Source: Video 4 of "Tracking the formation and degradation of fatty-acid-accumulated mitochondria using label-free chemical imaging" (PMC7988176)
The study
The authors use coherent anti-Stokes Raman scattering (CARS) and multiphoton autofluorescence to follow organelles in living MIAPaCa-2 cells (a human pancreatic cancer line) exposed to 24 °C, and in some sequences warmed back to 37 °C.

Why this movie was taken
The file has no descriptive caption. From file order and frame count it is probably the first part, at 24 °C before warming, of a longer series on one cell; this is unsure, and it could instead be another time-lapse of cooled cells. It is a single grey panel, a 150 by 150 pixel field, with no dye. Brightness is CARS signal from carbon-hydrogen bonds, tuned to about 2884 cm⁻¹ for lipids; lipid-rich structures look brighter. The paper says lipid droplets usually appear as round dots. There are 100 frames; acquisition was typically about 2.2 s per image. No clock or scale bar is printed.

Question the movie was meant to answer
How do lipid-rich structures in the cell look and behave over time?

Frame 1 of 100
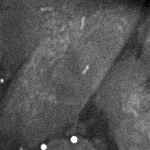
These are living MIAPaCa-2 pancreatic cancer cells, packed closely enough that a broad, elongated cell lies between neighbours, with dark, lipid-poor gaps along its straight flanks. CARS contrast comes from the cells' own carbon-hydrogen bonds, so membranes and stored fat stand out without dye. Such cells keep neutral lipid in droplets, fat cores wrapped in a phospholipid monolayer, and burn fatty acids in mitochondria, double-membraned organelles that normally move along microtubules, fuse and divide. Cooling to 24 °C should slow metabolism, motor transport and membrane dynamics; the series can test whether lipid-rich organelles still move or change shape.

At the start, the central cell looks intact, with mottled cytoplasm probably reflecting membrane-rich organelles, and a smoother, slightly darker central area with a faint curved border that may be its nucleus. Its most lipid-rich structures are a few separate, short, nearly straight rods. Their shape suggests mitochondria rather than droplets, although the lipid signal alone cannot identify them, and a row of small droplets or a droplet smeared by motion during the scan remains possible. By contrast, the intense round bodies at the margin of the cell below fit lipid droplets. One frame cannot show whether anything is moving.

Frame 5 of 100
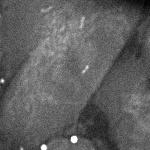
Over roughly 9 s, the rod-like organelles hold their places but one shows that it can bend. The rod at the cell's top margin lies almost straight and level at first, then in the latest image is kinked, with one half swung toward the cell's upper end. That suggests a bendable filament, pushed by thermal and cytoskeletal forces in the cytoplasm, although one image cannot show whether the bend will last. The upper rod and the lowest rod keep their positions and orientations with only slight wobble, as if tethered or held by the surrounding cytoskeleton and membranes. None travels along a track; slowed motor transport at 24 °C could explain this, but mitochondria also pause at 37 °C.

Because the rods reappear in every scan, a single droplet smeared by motion is now unlikely; mitochondria fit better, while a chain of small droplets is still possible. The round droplets in the cell below stay put and keep their shape. The brighter cytoplasm is no sign of new lipid, since the dim region beside the cell brightens with it, pointing to a signal or focus shift.

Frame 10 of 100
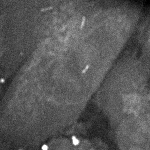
The lipid store in the cell below rearranges within two scans, about 4 s. Its brightest droplet stays round through the first few images, then lengthens and in the next scan appears as two touching bodies, a large one shifted slightly down and a small one near the original spot, and the pair then persists. Most likely a small droplet that had been hidden above or below the large one, or just out of focus, has slid or rolled into view. True splitting is less likely, because surface tension holds the fat core round. Even at 24 °C, then, droplets can still be jostled, by motors or by passive cytoplasmic motion.

In the central cell, the top-margin rod's kink does not last: it is straight again by the first scan of these roughly 11 s, as expected of a flexible filament, or a loosely linked chain, that bends and recovers. It does not return to its old angle, however, but keeps a tilt of about 15°. The upper and lowest rods remain in place. A faint spot appearing just outside the cell's left flank is probably a small lipid body entering focus.

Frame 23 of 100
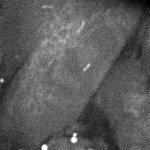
The upper rod behaves as a flexible filament free to turn in three dimensions. About 4 s into this roughly 29 s interval it briefly becomes short and intensely bright, then lengthens again by the next image shown. Tilting toward the viewing axis, which stacks more lipid into the focal spot, explains this better than true contraction or new lipid. It then bows and shifts about a third of its length deeper into the cell, perhaps pulled by a motor or carried by cytoplasm. This favours a slender mitochondrion, without excluding a linked droplet chain.

The rod at the cell's top margin bows briefly, then in the last scans swings from its tilt to level, while the lowest rod only wobbles. In the cell below, the small droplet pivots around the large one without merging, supporting two separate, loosely associated droplets. The mottled cytoplasm near the left flank reshuffles more than the nuclear border does, so membrane organelles are probably moving there, though the slightly fainter border allows some focus change too.

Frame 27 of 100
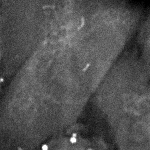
The upper rod now holds a bend instead of springing straight. Within the first scan, about 2 s, its shallow bow tightens into a hook, with the end toward the cell interior turned to one side, and the hook persists through the remaining scans to about 9 s. A free elastic filament would be expected to straighten quickly, as the top-margin rod did after its early kink, so something is probably keeping this one bent, such as attachment at one or both ends or crowding by cytoskeleton and membranes. The rod also slips back about a quarter of its length toward the cell's upper end, so its earlier move inward looks like back-and-forth jostling, not the start of directed transport.

The rod at the top margin tilts briefly, levels, then arches in the last image, another passing bend. The lowest rod stays put; its ends sometimes look brighter than its middle, which leaves a droplet chain possible. The droplet pair stays together without merging. The cytoplasm's late dimming is not lipid loss, because the lipid-poor gaps and the neighbouring cells dim with it.

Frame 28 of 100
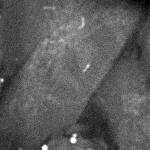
The hooked upper rod keeps its bend for another scan, about 2 s, with both ends nearly in place and its elbow perhaps slightly sharper. That supports a filament held bent, probably by attachments or crowding, though a linked droplet chain could be held the same way. By contrast, the rod at the top margin flattens from its arch almost to a straight line, so its bend was brief, as expected if thermal or cytoskeletal pushes flex it and it then recoils. The two rods thus seem to differ in how firmly their surroundings hold them.

The lowest rod stays in place, and the droplet pair remains together without merging. Near the left flank, the diffuse lipid-rich patch resolves into smaller separate spots, and the nuclear border looks clearer. Signal has recovered across the whole field after the dim previous scan, so these details probably stand out better rather than having moved or changed focus.

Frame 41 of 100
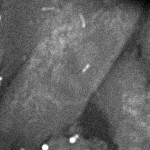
The upper rod's hook opens again within about 4 s, so whatever held it bent let go quickly; this weakens my suggestion of firm attachment or crowding. Over the rest of these roughly 29 s the rod stays a shallow, flexing filament and ends slightly nearer the cell's upper end, with its inner tip brightest. It looks briefly beaded midway, so a linked droplet chain remains possible beside a mitochondrion. The top-margin rod swings one way, then the other, holds the new tilt for about 15 s and then nearly levels, probably turned by cytoskeletal or thermal pushes. The lowest rod stays anchored, so slowed motor transport at 24 °C cannot be the only restraint; local tethering probably differs.

In the cell below, the small droplet rolls gradually further around the large one without fusing. A faint lipid body outside the left flank shifts toward the central cell, perhaps drifting in its neighbour. The mottled membranes near the left flank slowly change pattern while the nuclear border stays in place, so organelles there are probably moving. Curved strands in the lower cytoplasm look sharper only in the last scan, when the whole field is brighter, so that is no rearrangement.

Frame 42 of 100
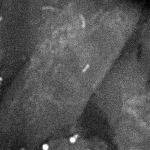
The rod at the top margin of the central cell flexes again within this single scan, about 2 s: its nearly straight, nearly level shaft becomes a shallow arch, with the end toward the cell interior curving down. It arched and flattened earlier too, so it probably keeps bending under thermal or cytoskeletal pushes, although some of the curve could be a faint end coming into focus. The upper rod keeps its shallow bow and the lowest rod stays anchored, so the rods still differ in mobility.

The fine strands in the lower cytoplasm largely fade, and the mottling near the left flank softens. Signal drops across the field in this scan, lipid-poor gaps included, so the strands have lost visibility rather than dispersed, and the nuclear border keeps its place. The faint body outside the left flank dims but does not move closer, so its drift has not continued. The droplet pair stays in contact without merging.

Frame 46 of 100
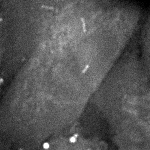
The upper rod slides deeper into the central cell while its shape relaxes. In the first scan its inner end briefly curls more tightly; over the next three, about 7 s, it straightens and its inner end advances by roughly a quarter to a third of its length, its outer end by about a fifth. The lowest rod and the droplet pair barely move, so this is not the whole field shifting. A short run in one direction, roughly along the rod's own axis, would fit a motor pulling a mitochondrion along a microtubule, but cytoplasmic flow or recoil after bending could do the same, and its earlier inward move reversed.

The rod at the top margin loses its arch and ends straight and tilted, again a brief bend. The lowest rod stays anchored, at times brighter at its ends than its middle, so a droplet chain remains possible there.

The right-hand neighbour's lipid-rich patch fades in the last scan, but the cytoplasm around it dims by the same proportion, so the signal has dropped there and no lipid has been lost.

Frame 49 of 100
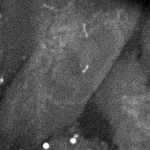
The upper rod keeps travelling deeper into the central cell, which strengthens the case for a directed run. It advances in the same direction in each of the three scans, about 7 s, covering roughly 40% of its length, with the smallest step last. Its outer end follows its inner end and its length hardly changes, so the whole organelle is moving rather than growing or stretching. The static lowest rod rules out drift of the field. A motor drawing a mitochondrion along a microtubule fits best, meaning transport can still operate at 24 °C, but local cytoplasmic flow is not excluded.

The lowest rod stays in place but develops a slight kink between two brighter ends. Its hold therefore seems to limit travel, not bending; the lobed look also keeps a droplet chain possible. The top-margin rod tilts more steeply, its inner end dipping. The droplet pair remains in contact, unmerged.

The right-hand neighbour's lipid-rich patch brightens again, supporting a focus or signal change rather than lipid loss.

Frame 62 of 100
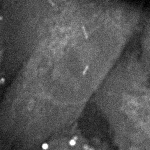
The upper rod finishes its inward run at the edge of the nucleus. It advances by about 40% of its length in the first 4 s, so the whole run has covered about one rod length in 20 s, then stays put for about 9 s with its inner half overlying the nuclear margin, beside a fine strand that borders it. By about 20 s it is briefly kinked, and 4 s later it is straight again and has slipped back about a fifth of its length, keeping most of the advance. A pure elastic recoil should not leave so much net travel, so a motor that stalled, perhaps against the nucleus, fits well; cytoplasmic flow is still possible.

The lowest rod makes a trial move: around the same time it slides inward by about a quarter of its length, its inner end brightest, then returns within about 4 s. It loses its kink, ending straight, steeper and more even in brightness. That favours a continuous filament, probably a mitochondrion, on a springy tether rather than a rigid anchor. The top-margin rod swings steadily steeper as its outer part leaves the imaged area, so its apparent shortening is not contraction.

In the cell below, the unmerged droplet pair shifts slightly while a dimmer lipid cluster appears beside it, through movement or focus. The right-hand neighbour's patch only fluctuates with its cytoplasm.

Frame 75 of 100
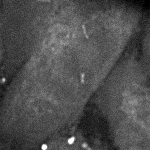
The lowest rod breaks free of its long-held position, so it was not permanently anchored, as I had suggested. After a slight bend in the first 4 s, it slides deeper into the central cell, toward the curved nuclear border, while turning to lie nearly along its path. It covers about four fifths of its own length in about 20 s, fastest in the middle, then stops for the last 7 to 9 s. It travels within the outline of the nucleus, so it probably lies just above or below it, in the thin cytoplasm there, or in a fold of its surface. The upper rod stays almost in place, only bowing slightly, so neither focus nor drift explains this. Release from a tether followed by a short motor-driven run is plausible at 24 °C, but cytoplasmic flow could also carry and turn it. It ends as two bright lobes with a dim waist, which reopens the droplet-pair reading; a mitochondrion with a thin or tilted middle also fits.

The top-margin rod swings level at the very edge of the imaged area, partly cut off. In the cell below, the large droplet jumps toward the small one about 7 s before the end, and the two overlap in the last scans; this could be stacking, so fusion is not shown. The nuclear border keeps its place and clarity, so the changing, ring-like mottling beside it is probably real movement of membranes.

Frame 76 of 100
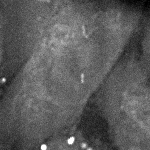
The lowest rod stays where its inward run ended, so it has now been still for about five scans, consistent with a short run that has stopped, whether a motor or cytoplasmic flow drove it. Its dim waist largely fills in within this scan, about 2 s, leaving a narrower, more continuous shaft with a small bright lower end. That shifts the balance back toward one slender organelle, probably a mitochondrion whose middle had tilted or thinned out of focus, although two droplets sliding closer together could look similar.

The upper rod keeps its place but flexes: its inner tip turns sideways into a small hook, with a slightly dimmer stretch before it. Thermal or cytoskeletal pushes probably bend it, as before.

In the cell below, the paired droplets stay overlapped, which still does not show fusion. The ring-like mottling near the left flank loosens as the cytoplasm brightens, so focus or signal change may explain much of it.

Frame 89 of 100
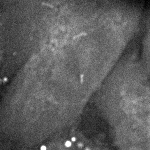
The paired droplets in the cell below come apart, which shows they never fused: over about 29 s their overlap opens until a gap separates the large and small bodies, mainly because the large one moves away. The closing-up I noted was stacking or contact, and whatever held them together was weak.

The upper rod folds and turns onto a new axis. For the first 4 s it is bent into an L, its hooked inner tip resting on the fine strand along the nuclear margin. At about 7 to 9 s it doubles over and becomes three-armed, a shape that lasts about 9 s, and then opens into an arch lying across the cell, with its inner tip nearly in place and its other end toward the left flank; by the end it is a long, gently bent shaft. Surviving such a fold intact favours a flexible mitochondrion, perhaps held at its inner tip, though a short side branch or a droplet chain is still possible; a pull on the free end or cytoplasmic flow could swing it. The top-margin rod moves back into view, while the lowest rod stays where its run stopped.

Outside the left flank, a small lipid body appears, then moves toward the cell's upper end over about 20 s, while a nearby bright droplet barely moves. Motor transport in the neighbour is plausible, but drift is not excluded.

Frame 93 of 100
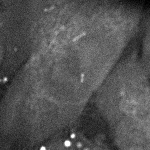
The small droplet in the cell below moves clear of the large one. The gap holds for about 4 s, then widens over the last two scans, mostly in the final one, while the large droplet barely shifts. Nothing now appears to bind the pair, although flow or a motor could equally have moved the small one.

The top-margin rod swings steadily through about 7 s: its outer end turns toward the cell interior while its other end stays nearly put. This suggests a pivot at one held end, probably driven by cytoskeletal forces or flow. Its middle dims, so a droplet chain remains possible. The upper rod straightens within one scan and stays straight, as an elastic filament would after bending. The lowest rod remains parked, its waist thinning only briefly.

Outside the left flank, the small lipid body nearly pauses, then steps toward the upper end in the last scan. Such uneven progress fits intermittent transport or jostling. Changing mottling and a clearer internal border suggest some focus shift.

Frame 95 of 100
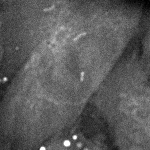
The small lipid body outside the left flank turns back. It jumps toward the upper end in the first scan, then recoils most of that distance in the second, about 2 s later. Such a reversal fits jostling, or opposed motors in the neighbour, better than steady one-way transport.

In the cell below, the small droplet swings around the large one at an almost constant gap, drawing nearer to the dimmer droplet. My earlier view that nothing binds the pair went too far, since a loose link or crowding could guide this path.

The top-margin rod kinks, then ends as a gently curved shaft with its dim middle filled in, which favours one slender mitochondrion over separate droplets. The upper rod stays straight for one scan, then bows again. The lowest rod edges slightly toward the upper end, still two-lobed, so it is parked but not rigidly held.

Two small lipid-poor spots near the left flank stand out again at almost the same places as in the earlier scans, so they are lasting structures rather than noise, perhaps watery vesicles.

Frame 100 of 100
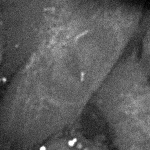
The droplets in the cell below come back together over about 11 s, with both taking part. The large one moves first, closing about half of the gap within about 4 s while the small one stays put; the small one then moves in, and they touch for the last two scans. Their two-lobed outline shows contact, not fusion. Repeated parting and rejoining fits a loose link or shared confinement, with motors or flow probably moving them.

In the central cell, the upper rod straightens within one scan, edges toward the cell's upper end, roughly along the nuclear margin, and finally bends at its dimming tip toward the left flank. The top-margin rod wavers between tilted and level and looks a little ragged in the last scan, without clearly leaving focus. The lowest rod stays parked as its waist fills and thins again. These rods remain flexible and unevenly mobile, most consistent with mitochondria, although shape and lipid signal alone cannot settle it.

The small lipid body outside the left flank only creeps. The lipid-poor spots blur, so their vesicle identity remains unsure.

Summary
MIAPaCa-2 cells keep neutral fat in round droplets and build membrane-rich organelles that the cytoskeleton holds, bends and moves. Over about 218 s, presumably at 24 °C, the central cell stayed intact while its three lipid-rich rods, probably mitochondria, behaved differently. The upper rod tilted briefly (about 24 s), held a hook (around 50–60 s), then slid about its own length to the nuclear margin (about 92–110 s), slipping back a fifth by 134 s. It folded and turned at about 170–183 s and lay obliquely at the end. The lowest rod made a brief move and returned (about 123–134 s), then travelled most of its length within 20 s over the nucleus and parked. The top-margin rod kinked and recovered within the first 11 s and kept bending and tilting, partly leaving view. In the cell below, a small droplet appeared beside a large one by 20 s, rolled around it, overlapped it near 160 s, was separate by about 185 s and touched it again by 216 s. The mottled membranes changed pattern over about a minute while the nuclear border stayed put. Motors, cytoplasmic flow and thermal forces could all contribute.

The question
The movie answers partly. Lipid-rich structures take two main forms. Round, intensely bright bodies fit droplets; they keep their shape, jostle and meet without shown fusion (frames 1, 27, 76, 100). Slender, dimmer rods bend, recover, turn and move intermittently. Frames 1, 27 and 46 show the upper rod straight, hooked and straight again; frames 46 and 76 show the lowest rod before and after its move. Movement therefore continues, but without a 37 °C comparison we cannot say whether cooling slowed it. The authors call their subject in related videos fatty-acid-accumulated mitochondria; bending and folding favour that over droplet chains, but identity is unproven here, and single-plane imaging confuses tilt with length change.

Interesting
First, each inner rod switched from restraint to a short run while the other hardly moved. This could mean local untethering followed by motor transport; the upper run stopped at the nuclear margin. I am confident of the switches, not their cause. Imaging labelled mitochondria and microtubules together, with and without nocodazole, would test it.

Second, the two droplets separated and rejoined without lasting fusion. A loose tether or shared confinement could keep them near each other; chance and depth overlap remain possible. I am moderately sure they stayed distinct. Fast three-dimensional imaging with a droplet dye and markers of contact proteins or cytoskeleton would help.

Third, no rod visibly divides here, but Supplementary Video 5, apparently the same cell later, shows the upper rod shorten to a compact bright spot within about 20 s (at 2.2 s per image); the other rods seem to end as spots too. Depolarized mitochondria elsewhere shorten to globes without fission (PMC5762872), and cold-induced fission in endothelial cells was reported below 21 °C (PMC8802553). Rounding of one continuous organelle is my guess; end-on tilting, droplet gathering or, less likely, bacteria remain possible. A membrane-potential dye, a mitochondrial protein marker, DNA staining and recorded temperature would distinguish these.

